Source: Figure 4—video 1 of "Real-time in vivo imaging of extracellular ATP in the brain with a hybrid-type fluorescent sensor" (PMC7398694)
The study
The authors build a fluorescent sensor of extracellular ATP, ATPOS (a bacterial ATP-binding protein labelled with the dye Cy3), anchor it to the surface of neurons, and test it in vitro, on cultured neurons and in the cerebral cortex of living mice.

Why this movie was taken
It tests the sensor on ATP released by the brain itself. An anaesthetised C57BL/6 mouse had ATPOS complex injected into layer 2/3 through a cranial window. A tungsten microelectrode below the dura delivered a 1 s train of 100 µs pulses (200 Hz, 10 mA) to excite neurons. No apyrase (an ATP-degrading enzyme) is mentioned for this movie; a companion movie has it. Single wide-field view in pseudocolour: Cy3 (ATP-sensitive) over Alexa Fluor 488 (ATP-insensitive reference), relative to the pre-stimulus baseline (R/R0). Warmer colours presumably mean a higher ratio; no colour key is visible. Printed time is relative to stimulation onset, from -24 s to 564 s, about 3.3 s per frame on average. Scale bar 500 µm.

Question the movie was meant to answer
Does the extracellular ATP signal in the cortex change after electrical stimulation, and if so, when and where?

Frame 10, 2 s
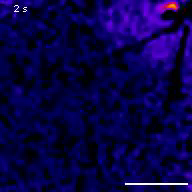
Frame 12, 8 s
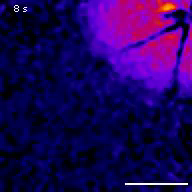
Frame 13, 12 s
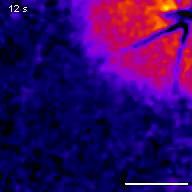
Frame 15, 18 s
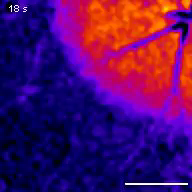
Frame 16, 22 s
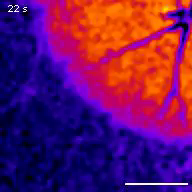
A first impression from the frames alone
A brief train ignites a broad zone, then a steady travelling front. Seen: at 2-4 s (frames 10-11) the Cy3/Alexa Fluor 488 ratio rises weakly and together over roughly half a millimetre. From about 12 s a sharpening edge travels at roughly 25-35 µm/s with little slowing or loss of amplitude, as a smooth arc across vessel branches, to the far corner. Extrapolating that speed back to stimulation does not give a point source: the apparent starting radius is several hundred micrometres. Inference: there are two processes, direct or synaptic recruitment of a core and then a regenerative wave that starts once the core passes a threshold. Diffusion would slow and blunt. The pace is slow for spreading depolarisation as usually quoted and fast for cultured astrocyte calcium waves, so the relay is open. An ATP-dependent relay is possible, but ATP could equally be an output of the wave.

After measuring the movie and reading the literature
ATP wave starts broad, then travels steadily
In one recording from a stimulated mouse cortex, a weak ATP-sensor signal appears within seconds over a patch several hundred micrometres wide, and a sharp front then leaves it at about 2 mm per minute, as expected of a spreading depolarisation.

What is untested comes first. No potential, potassium or astrocyte record, graded stimulus or receptor block accompanies these movies, so a threshold and the identity of the relay are inference.

What is seen, in one control movie: at 2 s after a one-second train the ATP-sensor ratio is up by about 5% within some 400 µm of the electrode and fades by 620 µm, in 3 of 3 sectors. It is graded and uneven, and part is a field-wide step. From about 12 s a front leaves this zone at about 31 µm/s, 1.9 mm/min, in 5 of 5 sectors, with a width near 200 µm from 11 to 28 s. Outer tissue rises more steeply than the core.

Several measurements go against the first reading. The apparent starting radius is 254-427 µm at a 30% threshold but 65-279 µm at 50%. A square-root law fits the whole track about as well as a line, so the proposed refutation does not decide; what excludes diffusion is the coefficient required, about 19,000 µm²/s, and an ATP puff that stays local. Peak signal drops by about a fifth across the field. Most important, the apyrase movie lacks the 2 s zone in 3 of 3 sectors, and its front extrapolates to a negative radius in 19 of 20 fits. The wave repeats in that movie; the broad immediate start does not.

The best explanation is spreading depolarisation with ATP rising as it passes. The speed is ordinary: the paper reports about 2 mm/min, cites 2-5 for CSD and concludes active propagation. Figure 4C-D plot the early wide profile without discussing ignition. In slices, a local non-propagating response followed seconds later by a regenerative wave at 2.5 mm/min is known and needs NMDA receptors, and a minimum depolarised volume is standard. Whether the early zone here is that separate stage, or depth blur and slow sampling of one wave, is about even.

ATP as the relay is disfavoured, because the front is no slower under apyrase, but apyrase is incomplete and this is one movie per condition. A blood or swelling contribution is likely; it cannot be everything, since apyrase and not BSA halves the peak.

What is left as new is small: an early, wide ATP-sensor signal before the wave in vivo, and a hint that apyrase removes it and delays the start, echoed by the group-average trace. Paired trials with graded trains and DC potential would settle it.

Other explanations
1. One wave only; the broad core comes from widefield depth blur, 3.3 s sampling and contour choice. For: intercept shrinks with threshold; the apyrase movie shows no positive intercept. Against: 450 µm half-width by 2 s needs about 200 µm/s or more, six times the later speed; control group mean also has an early foot. About 35%. 
2. Passive ATP diffusion from the electrode. For: sqrt(t) fits the contour. Against: required D about 19,000 µm²/s, far above small-molecule diffusion in tissue (established knowledge); no broadening from 11 to 28 s; the ATP puff spot stays local for a minute. Under 3%. 
3. Blood-volume, swelling or pH artefact in the two-dye ratio. For: vessels dark at once and later inverted, field-wide step at frame 10, half the signal survives apyrase, no non-binding sensor control found. Against: peak 31.4% falls to 15.8% with apyrase but not with BSA. As a part of the signal about 50%, as sole cause about 7%; it could make up more of the weak 2 s zone than of the wave. 
4. ATP-dependent astrocyte relay. For: ATP is high at the front and onset is later under apyrase. Against: front no slower under apyrase. About 5% as main relay.

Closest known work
PMC7398694 (source, opened): same recording, wave, speed and active-front conclusion; lacks an ignition-zone analysis. 
PMC10408042 (opened in part), nearest other: mouse slices, KCl puff; local non-propagating optical rise, then a delayed regenerative wave (7.4 s, 2.49 mm/min), NMDA-receptor dependent. Same two-stage pattern; differs in slice, KCl, intrinsic signal and a smaller local zone (near zero by 200 µm). 
PMC6734429 (review, opened in part): minimum potassium (12 mM) and tissue volume (about 1 mm³) to trigger SD; electrical trains as trigger. No ATP imaging in the passages read. 
PMC11267761 (opened in part): P2X7 antagonism left CSD threshold and cortical speed unchanged. 
PMC12613364, PMC11773941: search results only, not opened. 
Searches for other ATP-sensor imaging of CSD gave no direct match; the search covers titles and abstracts only. 
Left as new: an early, wide ATP-sensor zone before the wave in vivo, in one movie.

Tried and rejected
Free-centre circle fits: arcs fit, but centre and radius trade off. Linear versus sqrt(t): not decisive. Width fits after 38 s: edge-limited; 31-38 s values are larger and may be real broadening. Exact starting radius: threshold-dependent. Frame repeats: none, no inter-frame difference below 1.5 in either stimulation movie. Sensor lag as cause of the delay: rejected, 5-9 per s on and 2 per s off. Apyrase electrode point is guessed; two choices (x=145, 183) both gave late onset and a front no slower, but speeds scatter 33-72 µm/s and inner onset order is irregular. My earlier statement that the apyrase movie repeats the patch-then-front pattern is narrowed: it repeats the front, not the immediate zone.

